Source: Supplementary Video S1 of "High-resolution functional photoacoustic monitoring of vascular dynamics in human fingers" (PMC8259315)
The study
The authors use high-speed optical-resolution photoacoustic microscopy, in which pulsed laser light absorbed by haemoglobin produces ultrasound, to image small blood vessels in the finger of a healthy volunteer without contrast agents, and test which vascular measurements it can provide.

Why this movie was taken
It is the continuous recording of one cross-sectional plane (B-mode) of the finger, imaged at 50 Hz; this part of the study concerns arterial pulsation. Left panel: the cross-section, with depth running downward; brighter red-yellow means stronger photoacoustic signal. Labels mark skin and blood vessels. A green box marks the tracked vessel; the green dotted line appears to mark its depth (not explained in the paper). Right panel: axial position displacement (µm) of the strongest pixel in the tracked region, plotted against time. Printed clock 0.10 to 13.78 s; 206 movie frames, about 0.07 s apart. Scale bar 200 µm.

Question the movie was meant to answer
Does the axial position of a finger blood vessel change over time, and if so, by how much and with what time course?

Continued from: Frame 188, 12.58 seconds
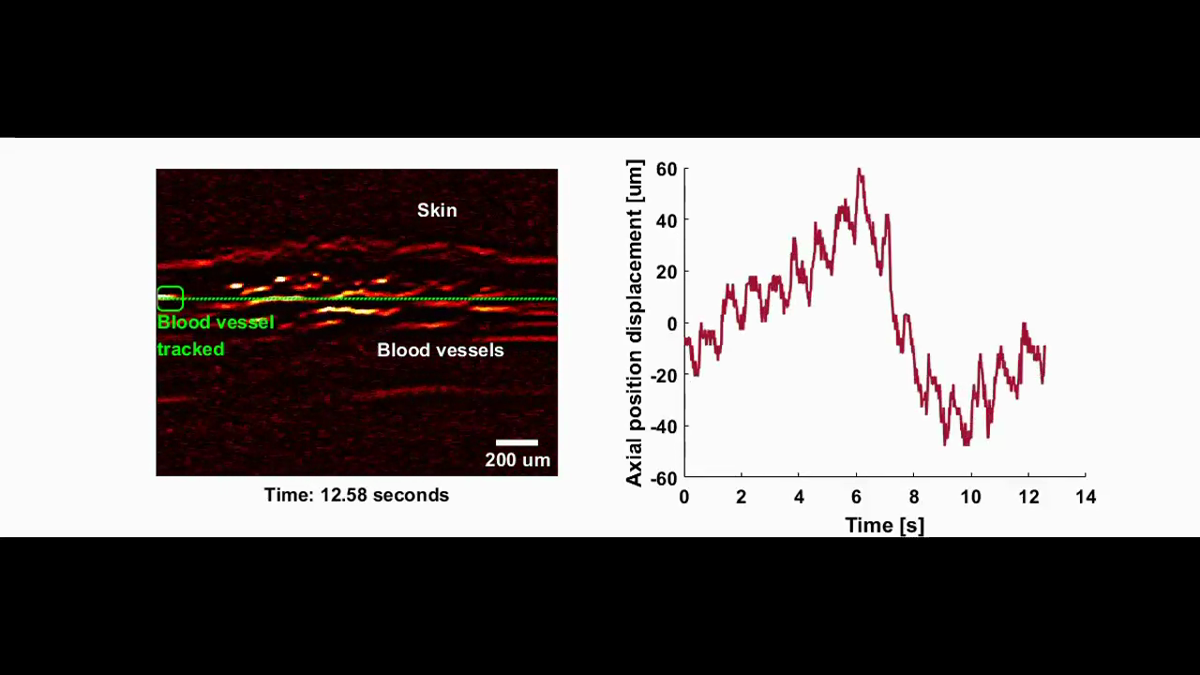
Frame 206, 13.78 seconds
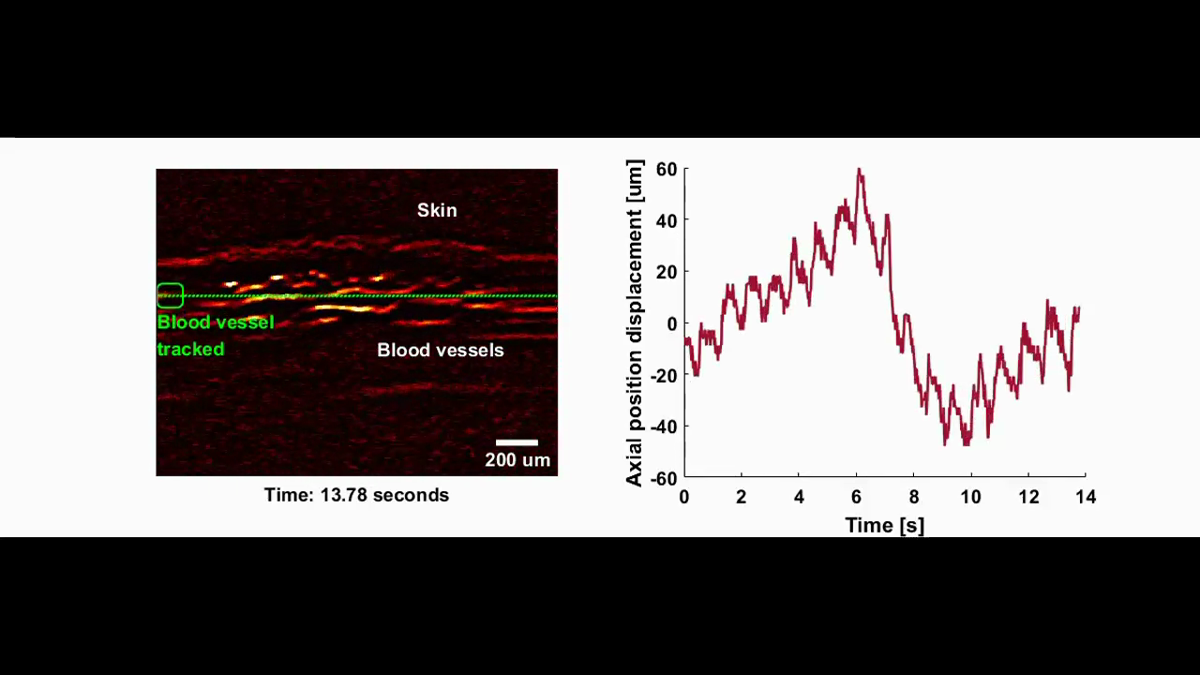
The finger completes another heartbeat, and its slow return toward the detector eases. The tracked vessel rises from about −24 to 9 µm in some 0.2 s, sinks over about 0.7 s to −27 µm near 13.4 s, then regains roughly 30 µm in under 0.2 s and wavers between 0 and 6 µm. The steep rise and slow, stepped fall again fit systolic filling and run-off. Skin, papillary segments and deeper vessels follow closely, rising some 25-27 µm in both beats with their spacing roughly kept. Their pattern changes little, but they slide another 15-20 µm sideways, so the hand is probably still moving; the tracked segment, at the border of the field, has dimmed by the end.

Seventeen upstrokes in about 13 s give a mean period near 0.8 s, roughly 74 beats per minute. The last intervals are nearer 0.9 s, perhaps normal beat-to-beat variation. Overall, the trace pulses by some 15-35 µm per beat within a range near 110 µm dominated by slower displacement; the surrounding tissue shows about 12-27 µm per beat within some 85-100 µm, so part of the trace's swing is tracking jitter. The heartbeat is the likeliest driver of the pulsation, but wall distension remains unmeasured.

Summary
Haemoglobin in red cells makes the finger's small vessels visible beneath the skin. Arterial pressure waves normally swell the compliant soft tissue at each beat, and run-off through the microvessels lets it recoil. The tracked vessel behaves as this predicts: it sank to about −20 µm by 0.5 s, rose steeply, and repeated the cycle every 0.8 s or so (about 74 per minute) until 13.78 s. Skin, papillary segments and flat vessels moved with it. Averaged over the beats, they rise in about 0.2 s and sink back over some 0.5 s, resembling systolic filling and run-off.

Slower displacement carried these beats. The tissue shifted toward the detector until the trace reached about 60 µm near 6.1 s, fell sharply from 7.1 s to about −48 µm by 9-10 s, then partly returned, ending near 5 µm. Skin and deeper vessels followed, so the finger travelled largely as a unit. Sideways sliding and changing papillary segments make hand movement the likeliest slow cause; breathing or vasomotor filling could contribute.

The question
Yes. The vessel's axial position pulses by about 15-35 µm per beat in the trace, roughly every 0.8 s, within a total range near 110 µm. The surrounding layers give a steadier estimate, about 12-27 µm per beat and 85-100 µm overall; the excess is probably the tracked point hopping along its vessel. The movie answers the size and time course clearly: 3.36 s shows the first repeated beats, 10.04 s the large slow fall, and 13.78 s the full trace. It answers the cause only partly, since no ECG or pulse signal is shown. Other evidence supports the heartbeat. In the study's companion cuff recording, tissue motion at heart rate is nearly absent under the cuff and returns as a sawtooth after release. In later work, finger vessel movement ran in phase with a simultaneous optical pulse signal and stopped under arterial occlusion (PMC9133750). Position is not diameter: skin and vessels step together, so wall distension is not demonstrated. Late values are less secure because the tracked segment has reached the field's border by about 7.4 s, and a sharp swing near 10.3-10.6 s is not shared by its neighbours.

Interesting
1. The pulse is nearly the same size in skin (median 18 µm), papillary segments (20 µm) and flat vessels (17 µm), across about 0.3 mm of depth. The swelling therefore probably arises deeper, or the finger moves with each beat. The later study proposes that arteries enlarging in systole push the surrounding tissue (PMC9133750). I am confident of the shared motion, less so of its source. Subtracting skin from vessel position, with simultaneous ECG and deeper arterial diameter from ultrasound, would separate displacement from local distension.

2. The slow excursion reverses twice, near 6 s and 10 s. Hand drift is likeliest: the later study attributes movement slower than the heartbeat to the subject's motion (PMC9133750), and in the cuff recording the tissue still shifts slowly, by about 30 µm, while its pulse is nearly absent. Vasomotion, usually quoted at about 0.01-0.1 Hz (PMC8924506), or breathing is possible, but under 14 s cannot establish a rhythm. Minutes-long recordings with the finger fixed, a respiration belt and laser Doppler flow would discriminate, as would paced breathing.

3. Papillary segments appear, fade and change prominence over seconds. Perfusion can change this pattern: in the cuff recording most of these segments are missing under the cuff and return over seconds after release, while the skin band persists. Here no cuff is shown and the tissue slides sideways, so sliding through the plane probably explains most of the change; I have low confidence in intermittent capillary perfusion. Repeated volumetric imaging, registered to the skin, would show whether individual loops truly empty and refill.

